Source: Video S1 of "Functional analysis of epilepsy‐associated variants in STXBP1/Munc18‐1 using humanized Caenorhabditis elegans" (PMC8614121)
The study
The authors use CRISPR/Cas9 to disrupt the worm gene unc-18, which encodes a protein used in synaptic exocytosis, then put in the human version, STXBP1 (normal or with epilepsy-associated variants), and test the worms' behaviour, pharyngeal activity and protein levels.

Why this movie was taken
It documents the starting strain, unc-18(ulv12), before any human gene is added. The allele is a 7-bp deletion predicted to cut the protein short. One whole worm is seen in a single plain transmitted-light view, with no fluorescent marker. Locomotion was normally scored in worms kept at 20°C, on agar or in liquid; the setting here is not stated. No clock or scale bar is printed; frame interval and magnification are not given.

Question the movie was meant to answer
How does a worm lacking normal UNC-18 move, and which parts of its body move, if any?

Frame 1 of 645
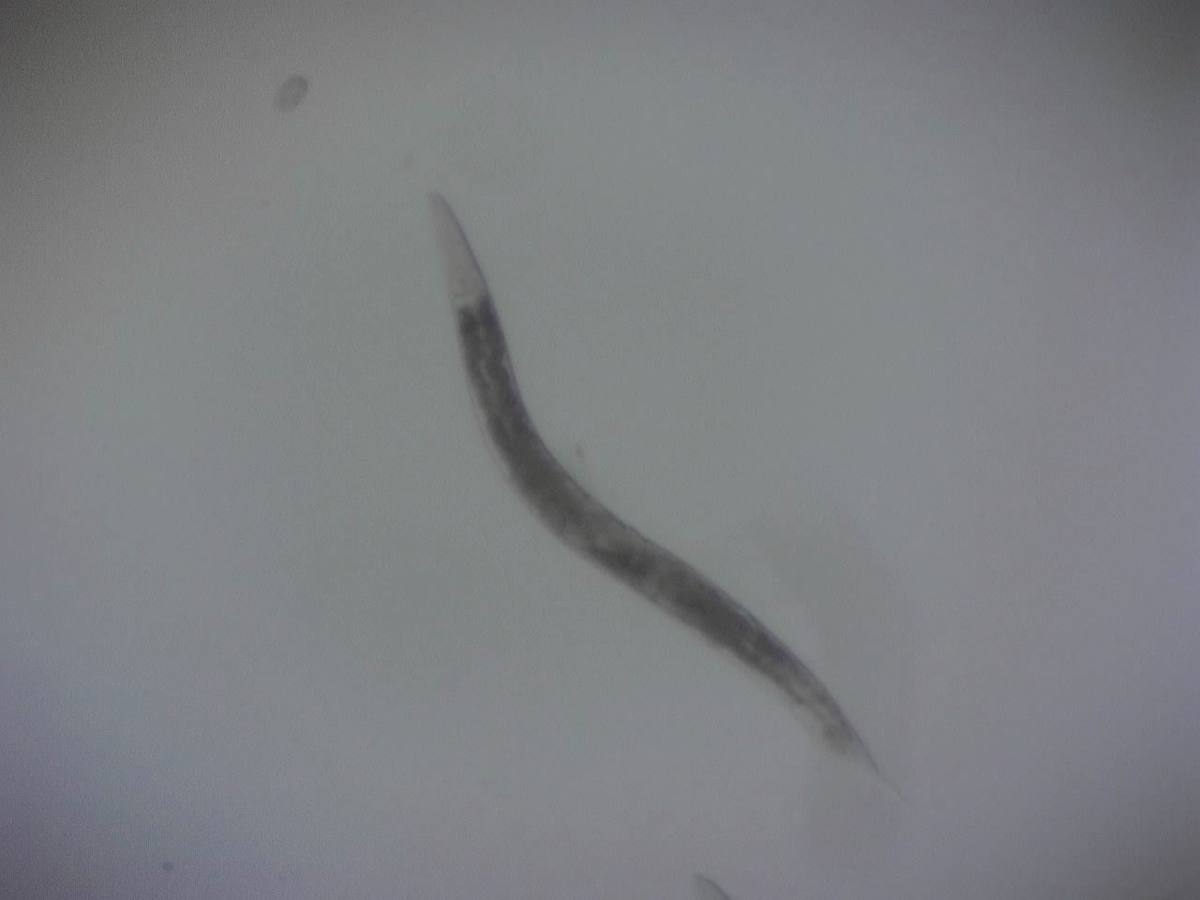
This is a whole *C. elegans*, probably an adult or late-larval hermaphrodite, whose movement depends on synapses that probably lack working UNC-18. The pharynx lies in the clear, tapering head, the granule-filled intestine darkens the trunk behind it, and the opposite end thins to a whip-like tail. The paler midbody patch is probably gonad displacing the gut.

In a normal worm, cholinergic motor neurons contract body-wall muscle on one side while GABAergic neurons relax the opposite side, so bends travel along the body. UNC-18 binds the SNARE protein syntaxin and helps assemble the complex that fuses transmitter vesicles with the presynaptic membrane. From other work, loss of UNC-18 greatly reduces evoked release and leaves worms almost paralysed but alive, since muscle itself is intact and some fusion persists. The movie asks how much movement that leftover release supports, and where. Head muscles and the pharynx have their own circuits, so they could differ from the trunk.

Now the worm holds a shallow, open S: one gentle bend behind the head and a weaker opposite curve toward the tail. It is neither tightly coiled nor rod-straight, and its outline looks full rather than shrunken. One frame cannot separate a paused worm from a paralysed one; the test is whether these bends travel.

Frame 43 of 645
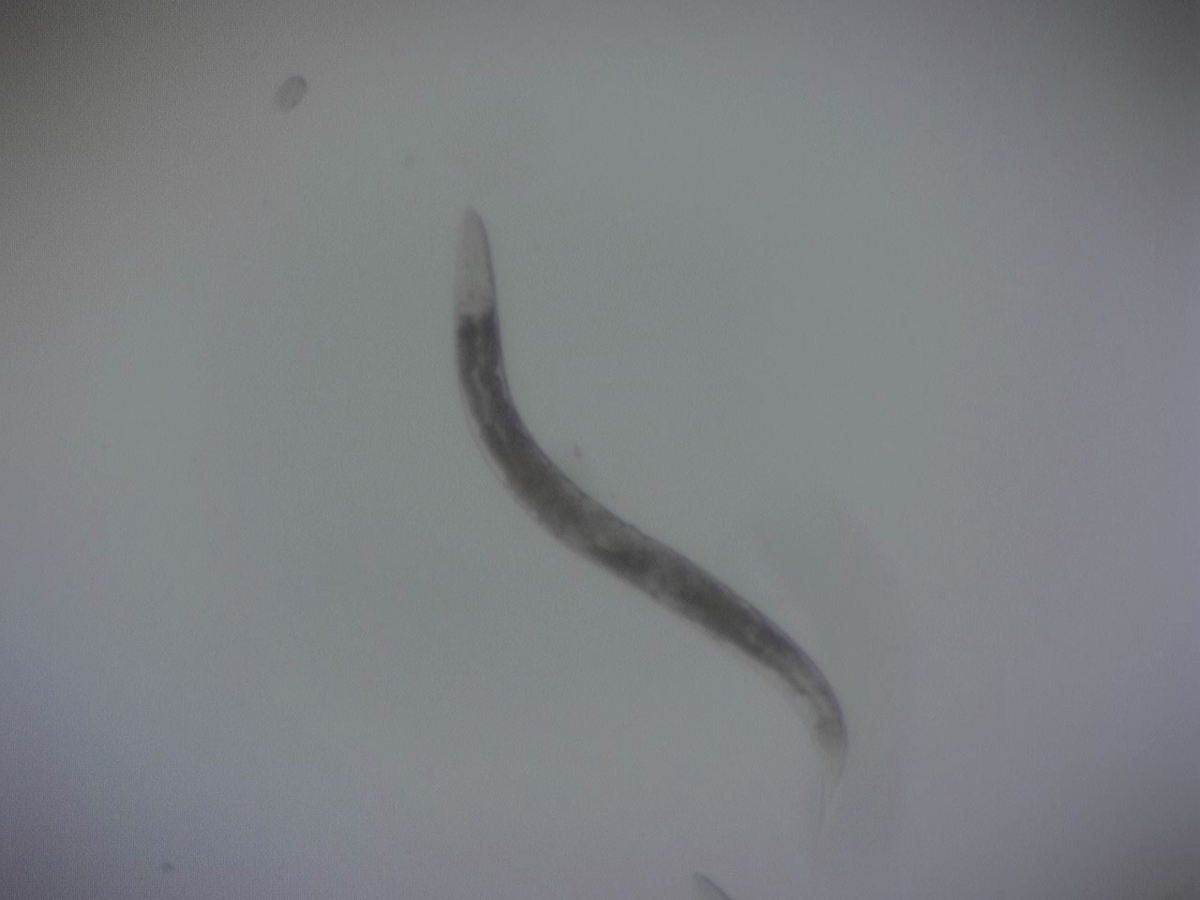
The mutant can still contract body-wall muscle, so this is not complete paralysis. From the start its head draws back along its own axis and re-extends about once every ten frames. The deepest pull comes at the end, when the tip retreats by roughly a sixth of the pharynx's length and the front of the intestine follows part of the way. Muscles on both sides of the head probably shorten together in each pulse. The rapid re-extensions make these pulses poor candidates for an attempt to reverse.

Late in the interval both ends also bend. The head swings toward the inside of the anterior curve, and within about ten frames the tail hooks the opposite way by roughly 30°, deepening the S. Opposite bends at the two ends, with surrounding objects fixed, argue against passive drift.

The trunk between them keeps nearly the same place and curvature, and no wave clearly passes through the midbody. The transmitter release that persists without normal UNC-18 could drive both kinds of movement; spontaneous muscle activity is another possibility. What seems lacking is coordinated drive along the trunk.

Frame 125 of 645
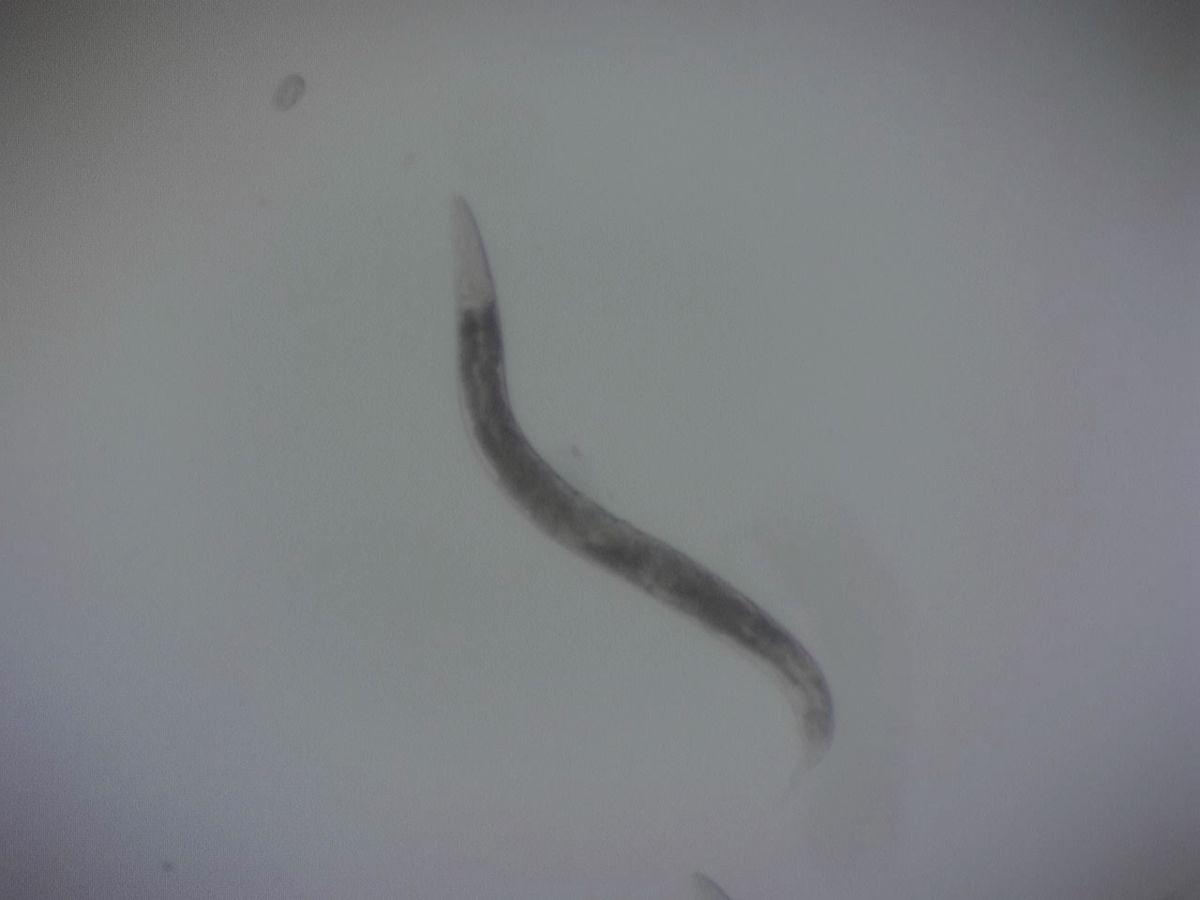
The mutant's head keeps pulling back and re-extending in a steady rhythm, about seven times in this interval and once every ten to twelve frames. Each retraction covers roughly a tenth of the pharynx's length, and the front of the intestine moves back with it, which favours real shortening over a tilt out of focus. The midbody barely moves, so the contraction is confined to the front of the body and probably involves muscle on both sides at once. In worms lacking a GABA receptor and given the convulsant pentylenetetrazol, the same extension and retraction above a paralysed rear is scored as a seizure-like head bob [PMC6200019]. Whether these are equivalent is unknown, because no treatment is stated here.

The head also swings outward during the first half of the interval, then drifts partly back, so the two sides of the neck can probably still be used separately. Recoil of stretched cuticle could contribute to the outward swing.

The tail tightens its hook on the same side early, then holds it without alternating. In normal worms, head bends pass down the trunk as motor neurons and stretch feedback recruit successive muscles. Here nothing visible is carried past the neck.

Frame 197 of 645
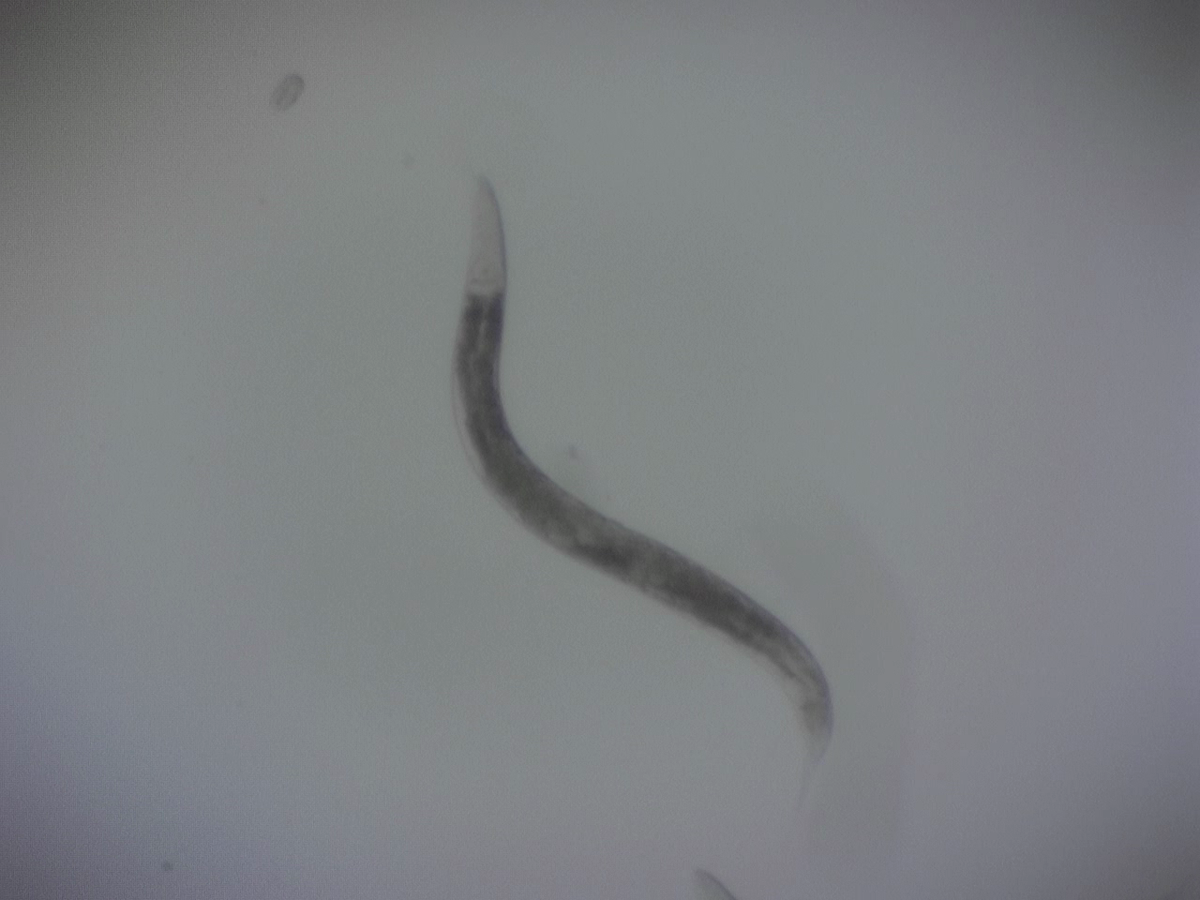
The mutant turns its head and neck back toward the inside of the anterior curve, while the rhythmic head retractions continue, about five to seven of them. The head first leans slightly farther outward, then most of the return happens in about a third of the interval, and the new angle holds. The front of the intestine turns with it by about 10°, so the curve behind the neck deepens. Inner-side muscle probably contracts to produce this, because a curve that was already bent becomes tighter instead of springing open. The neck never bends against the anterior curve.

The front of the intestine advances by about 2% of body length and the midbody by about 1%, without a wave to explain it. The tail hook loosens only slightly and keeps its side, and no wave visibly links it to the head.

The head thus does two things at once: it bends slowly to one side, and it shortens quickly and symmetrically. Residual transmission supports these local movements better than a wave that could propel the worm.

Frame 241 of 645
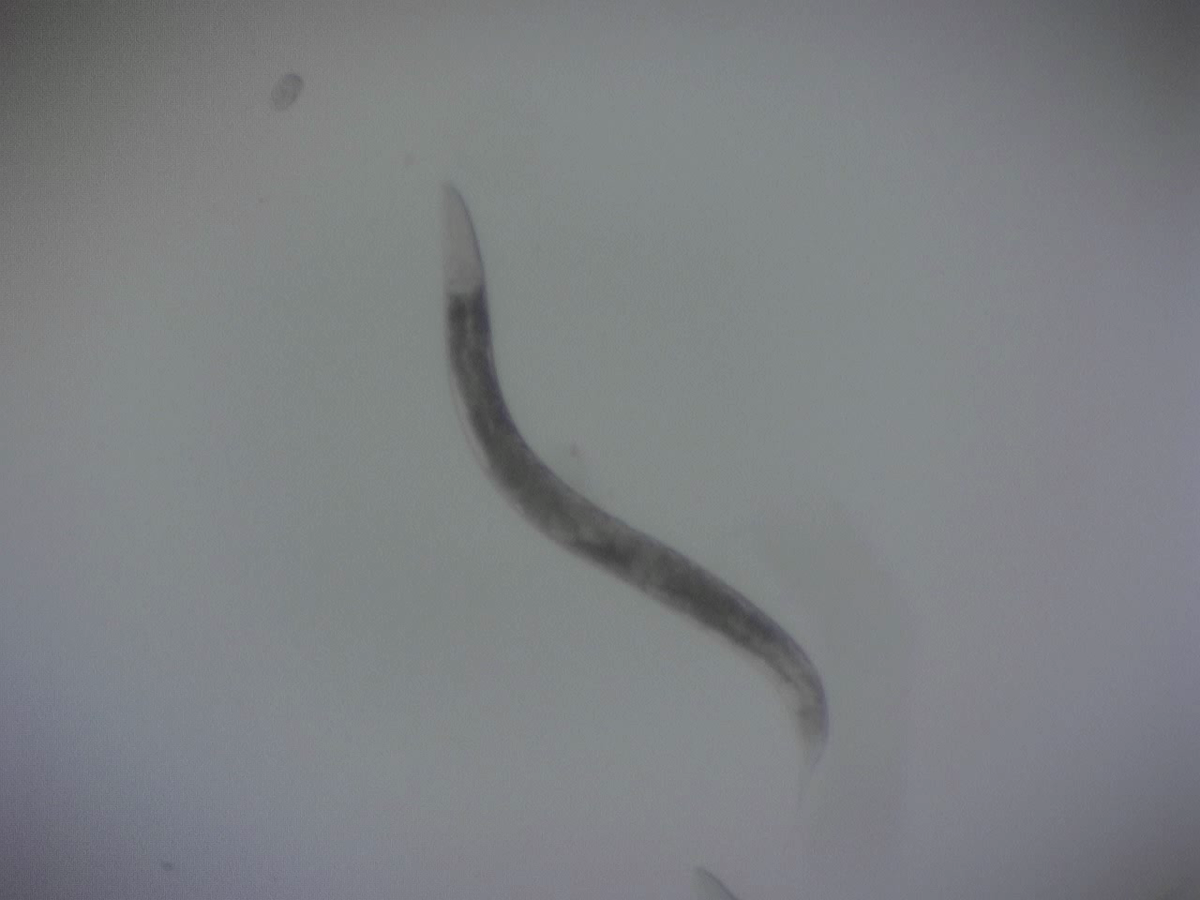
The mutant's head retracts and re-extends three times, then the neck leans outward, so the rhythmic shortening and the slow bending continue side by side. Each retraction takes the tip back by up to a tenth of the pharynx's length, and the front of the intestine retreats with it by a smaller amount. Movement of the gut with the head makes a simple tilt out of focus unlikely, so muscles on both sides of the head probably contract together.

The head and the front of the intestine swing toward the outside of the anterior curve mostly near the end, opening that curve. This could be outer-side muscle contraction or simply inner-side muscle relaxing and the cuticle springing back, because the curve loosens without reversing.

The tail keeps its hook, opening it only slightly. The midbody slips back by a small fraction of a percent of body length, so neither head movement yields useful thrust. Residual transmission probably still drives the head, without recruiting the trunk.

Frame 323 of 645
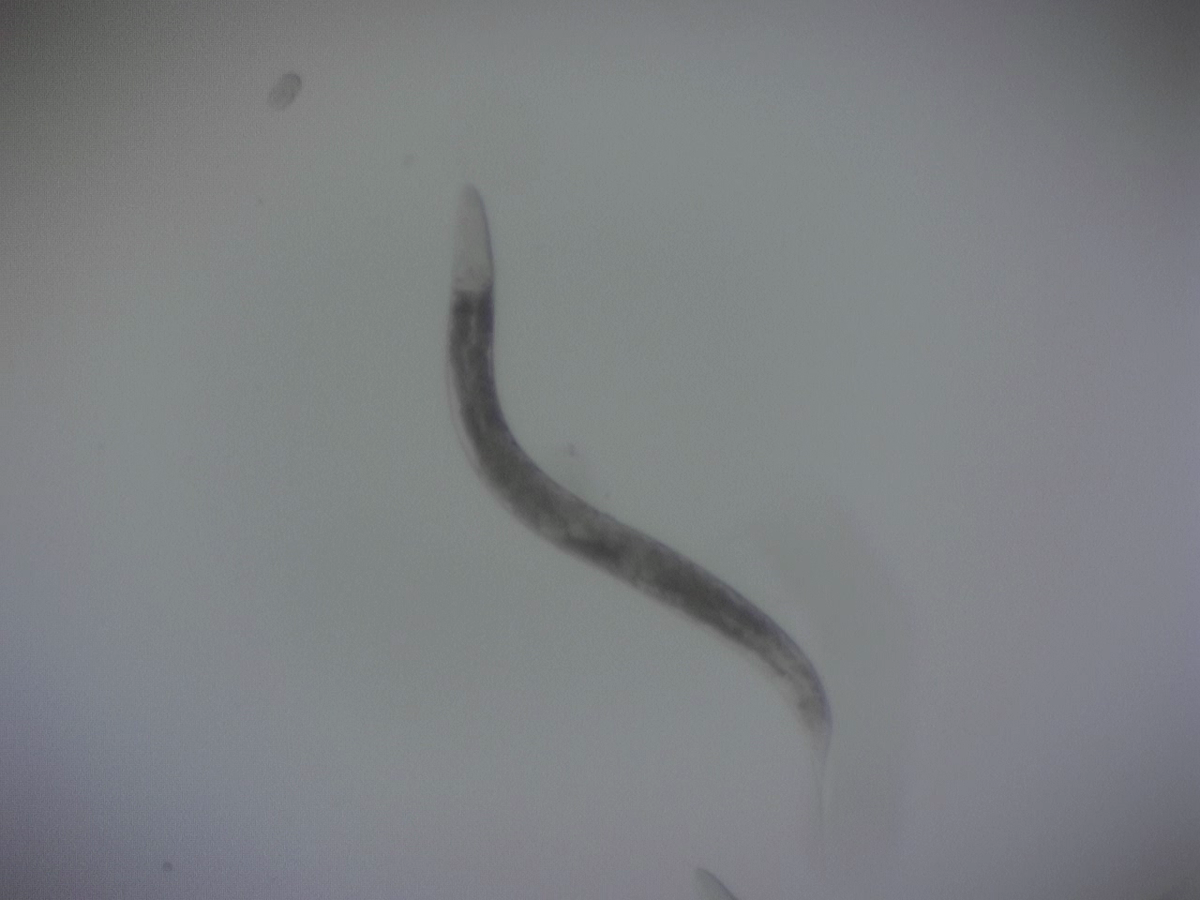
The mutant bends its head back toward the inside of the anterior curve, continuing the slow alternation while its head retracts about eight more times. The head first swings slightly farther outward, then returns, and although it wavers later, the neck keeps its new angle. The front of the intestine turns with it, deepening the curve behind the neck, so inner-side muscle is probably contracting across both regions.

The retractions still come about every eleven or twelve frames. The strongest take the tip back by about a sixth of the pharynx's length, with the front of the intestine retreating too. Brief contraction on both sides of the head explains this best.

The tail opens its hook by about 10° as the head turns inward, but a clear hook remains. The two changes could share a weak neural signal, be mechanically coupled or coincide by chance, since no wave is visible between them. The midbody edges forward by about 1% of body length and keeps its shape.

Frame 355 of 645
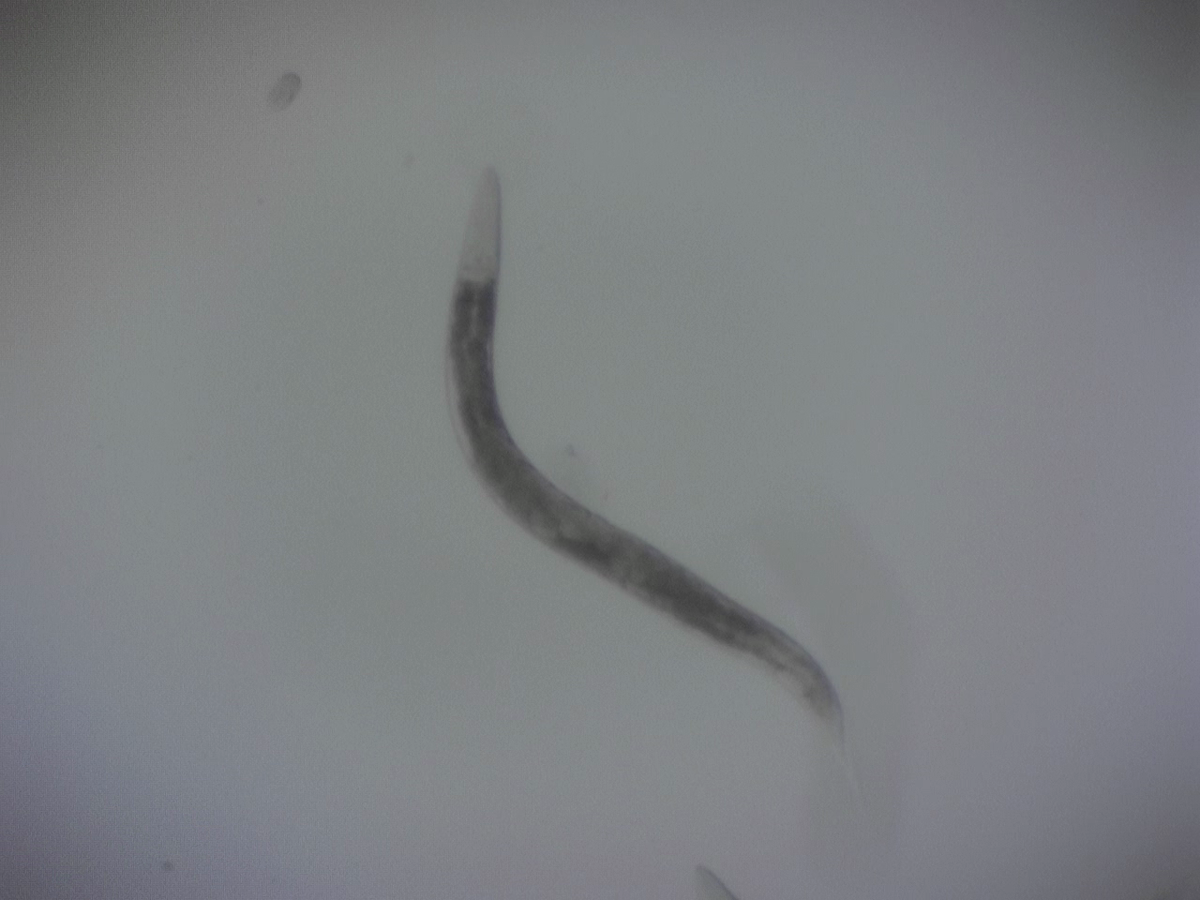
The mutant's head lengthens and stays extended for longer than in the earlier rhythm, so the retractions can pause. It drifts slightly outward meanwhile. Near the end the head pulls back sharply, by about a sixth of the pharynx's length with the front of the intestine following, and swings inward past its starting angle in the same movement. Muscles on both sides of the head probably contract together, with the inner side stronger, because a symmetrical contraction would shorten the head without turning it.

The tail opens a little further, and its thin tip swings outward without clearly bending into the opposite curve. Most of this comes late, close to the head movement. The timing suggests a link between the two ends but does not separate neural from mechanical coupling.

The front of the intestine edges forward before the sharp pull, and the midbody advances by slightly under 1% of body length while keeping its shape. No visible wave carries the bend through the trunk.

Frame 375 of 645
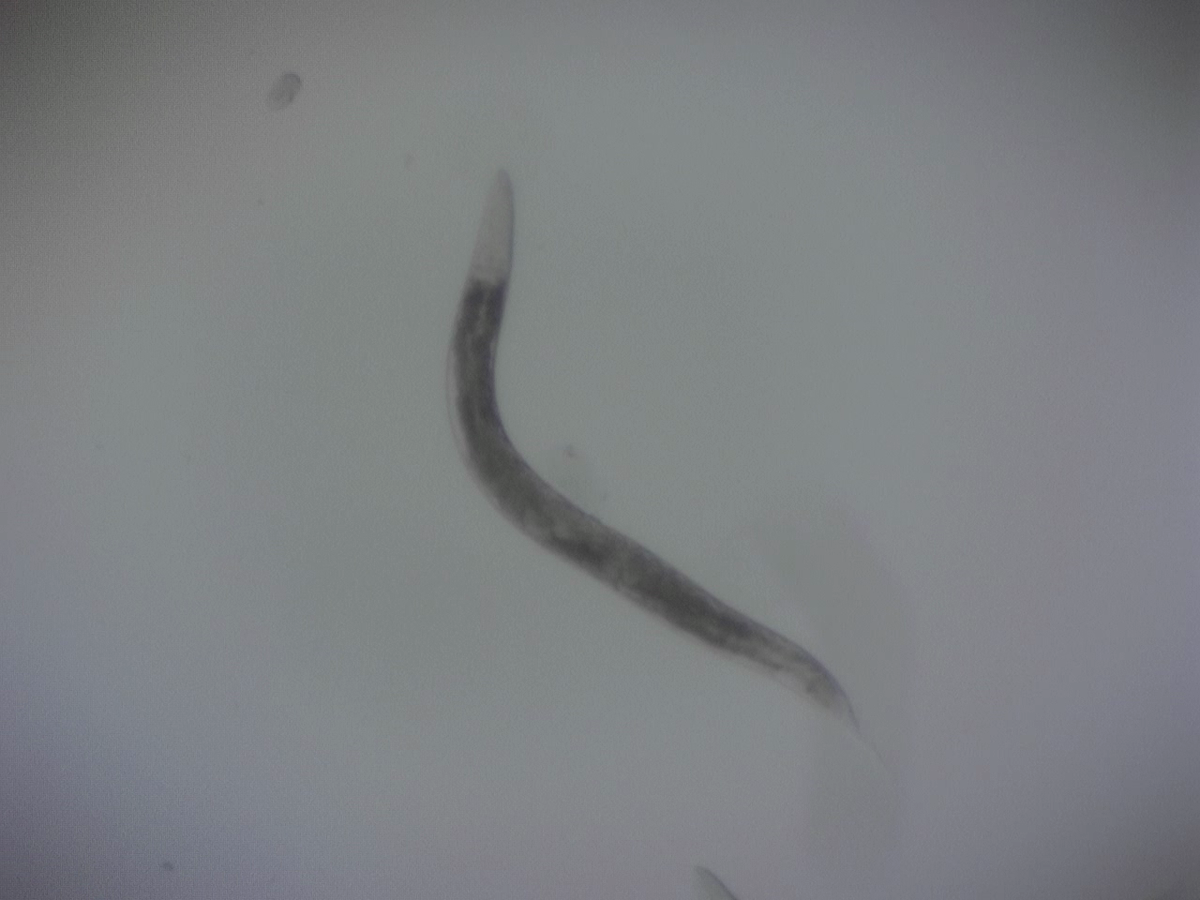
The mutant's head muscles contract in brief bursts again, so what this worm lacks is sustained, coordinated drive along the body, more than the ability to contract. The head tip pulls back by up to a tenth of the pharynx's length, re-extends, and pulls back again while it swings farther inward. The front of the intestine edges back with each retraction, which favours real shortening over a tilt out of focus. Muscles on both sides of the head probably contract together briefly, while inner-side neck muscle deepens the anterior bend.

The tail keeps straightening and its whip-like tip swings outward, with part of this coming before the head swing. That order weakens the link between the two ends and makes passive pulling by the head less likely; slow relaxation of the tail muscles would fit. A hook still remains.

The midbody holds its shape but slides forward by roughly half a percent of body length. The worm advances as the tail opens, so the straightening tail may push against the surface, though the distance is tiny.

